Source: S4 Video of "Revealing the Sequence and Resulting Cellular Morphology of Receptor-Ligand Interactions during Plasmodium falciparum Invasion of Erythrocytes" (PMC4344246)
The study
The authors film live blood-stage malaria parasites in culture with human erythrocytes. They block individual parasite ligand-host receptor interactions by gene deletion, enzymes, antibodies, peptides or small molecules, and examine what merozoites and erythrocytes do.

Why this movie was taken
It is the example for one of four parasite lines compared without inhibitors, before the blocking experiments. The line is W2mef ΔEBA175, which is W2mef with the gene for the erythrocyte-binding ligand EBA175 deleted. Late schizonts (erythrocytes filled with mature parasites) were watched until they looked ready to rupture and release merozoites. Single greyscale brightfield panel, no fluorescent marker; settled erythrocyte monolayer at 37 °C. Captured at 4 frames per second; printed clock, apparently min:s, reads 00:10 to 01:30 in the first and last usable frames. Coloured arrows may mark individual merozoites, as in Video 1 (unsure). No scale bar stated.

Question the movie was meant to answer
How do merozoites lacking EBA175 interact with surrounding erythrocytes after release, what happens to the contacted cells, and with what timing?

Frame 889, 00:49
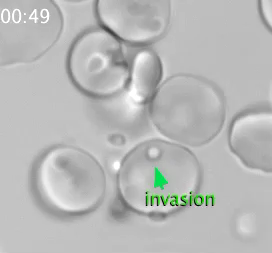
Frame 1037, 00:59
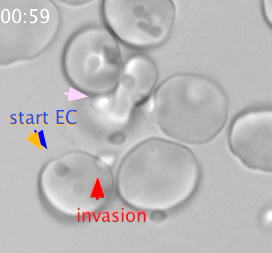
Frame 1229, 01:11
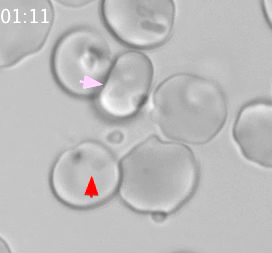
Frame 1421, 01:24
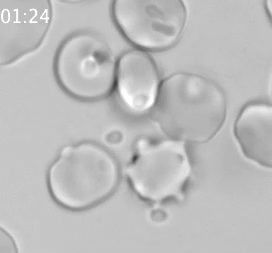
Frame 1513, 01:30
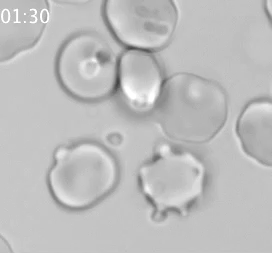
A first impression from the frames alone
Echinocytosis appears to start locally, near the latest entry site, and then spread. Seen: the discocyte's last annotated invader fades near its upper rim at about 00:53-00:56. The first blunt point forms on that side by 01:11 and becomes a rounded knob by 01:14-01:16. Scallops are then clearest on the knob side and lower rim at 01:19, while the far side is smoother; spikes surround the cell by 01:22. The first knob is rounder and larger than the later spikes. Established knowledge: post-invasion echinocytosis is usually treated as a whole-cell response to ionic or lipid change. Inference: the latest entry or discharge site may be a local weak point or source that nucleates spiking before a global shift. Contact with the round erythrocyte on the same side could also localise the point.

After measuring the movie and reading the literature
First bump rises where the parasite was last seen
In one invaded red cell the first rounded bump appears where the last parasite was seen, and in two other cells a similar bump replaces a visible parasite, but in only 2 of 6 cells that could be judged did the spikes themselves start nearest the parasite.

What is missing comes first: brightfield cannot show what the knob contains, and six decidable spiking cells cannot prove or exclude a bias of spikes toward entry sites. As far as it can be counted, spikes began nearest the parasite in 2 of 6.

In the movie's discocyte the knob is real. Its outline pushes out first and furthest at the upper rim, 3.0 px by frame 1210 and 5.3 px by 1300, while other points reach about 3 px only near 1300-1330. The green-labelled merozoite was last seen near 100 degrees and the knob appears at 103-109 degrees.

'Local start, then spread' is weaker. A faint corner at this angle is present from frame 610, before green's invasion label, beside a flat facing a neighbour; another grows at the left cell's contact. Later points arise separately, with no front. The authors' 'start EC' label stands by this cell more than ten seconds before the knob.

Two other cells suggest what the knob may be. In the neighbouring erythrocyte a dark internal parasite dims and a bright round bead rises about 8 px away, on a free rim, with no spikes. In S1 Video a dark parasite at the rim is followed by a bright bulge about 9 px away, which later flattens, also without spikes. So 3 of 10 examined cells show a round bulge at a parasite's position. The inference is that parasite, or membrane above it, is bulging out.

Evidence against this reading must stand beside it. In S2's blue cell a bright bead sits on the upper rim while the parasite stays well inside near the right side. Parasites in S1's yellow and red cells stay visible, without bulging, while spikes form. The discocyte's green parasite is out of sight for about 270 frames. S1's red and S2's blue cells scallop mainly away from their parasites, S2's black cell around its whole rim, and S1's magenta/cyan cell at both a contact and an entry.

The source paper's six figures, two tables and supplementary figure give timing, frequency and calcium, not the site of the first spicule. Its model cartoon draws undulations above the parasite, but makes no claim about them. The nearest known result is ejection of merozoites through their entry pore after echinocytosis, in 13 of 333 control events. What remains is a bulge seen before or without spiking, with no release.

Verdict: position and order largely confirmed in one cell; spread not seen; nucleation untested and not favoured; a modest new case of a known kind.

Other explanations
A. Local nucleation by entry or discharge (first reader). For: 2 of 6 decidable cells; S1 yellow parasite at 280-297 deg with outline points at 280-290 deg. Against: S1 red, parasite 46-65 deg, other points near 145 and 270 deg and lower rim scalloped first by eye, although one early point at 12-22 deg is only 30-50 deg away; S2 blue scallops on the rim away from its parasite, though loose merozoites touched that side; no front. About 15%.
B. Cell contact or existing geometry. For: the corner near 97 deg precedes green's invasion; the 205 deg corner lies at a contact; S1 magenta/cyan points toward a neighbour at 2491-2581, with another corner near magenta's entry. Against: the left-cell bead has no contact. About 25% for the knob, very likely for the earlier blunt corners.
C. Uninvaded merozoite or debris at the rim. For: loose merozoites drift past; the S2 blue bead could be one. Against: the discocyte knob grows continuously out of the outline at 1216-1279. About 7%.
D. Focus or display artefact. Against: outline change lasts over 100 frames and moves with the cell. Under 3%.

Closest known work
PMC7644091 (opened, passages), nearest: 'Type B' failures, merozoites ejected through the same pore after echinocytosis is complete, 13/333 control events (4%), usually staying attached. Same: parasite re-emerging at its entry site. Left as new: a bulge at the parasite before full spiking (1 cell) or with no spiking (2 cells), and no ejection seen; the two left-cell/discocyte beads could still be early Type B events cut off by the end of the movie.
PMC8206130 (opened, passages): lattice light-sheet; undulations soon after invasion, local tethers beside blocked parasites, ejection from cholesterol-depleted cells. Differs: tethers seen under R1 or cytochalasin D; no first-spicule map in passages read.
PMC4344246 (source, opened): timing and calcium only. A search on spicule initiation site gave nothing relevant.

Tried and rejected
Entry-site nucleation as a general rule: 2 of 6 decidable cells, not kept. First sector-onset analysis spoiled by overlay text; replaced by a check. First traces of left, S1 red and S1 yellow cells missed the rims; discarded. Retrace gives usable parasite positions, but in the left cell the outline cuts under the bead and in S1 red it climbs onto the black residual body after 2890. In a check the dark-spot tracker for S1 green often hit the box edge; only the 2111 dark and later bright positions, agreeing with the pictures, were used. In S2 blue it jumped to the rim at 1771-2131 and at 2701; only 2241-2601 used, and the planned rim-texture measure was not computed, so its scallop site is by eye. S3 checked not to be a duplicate of main.

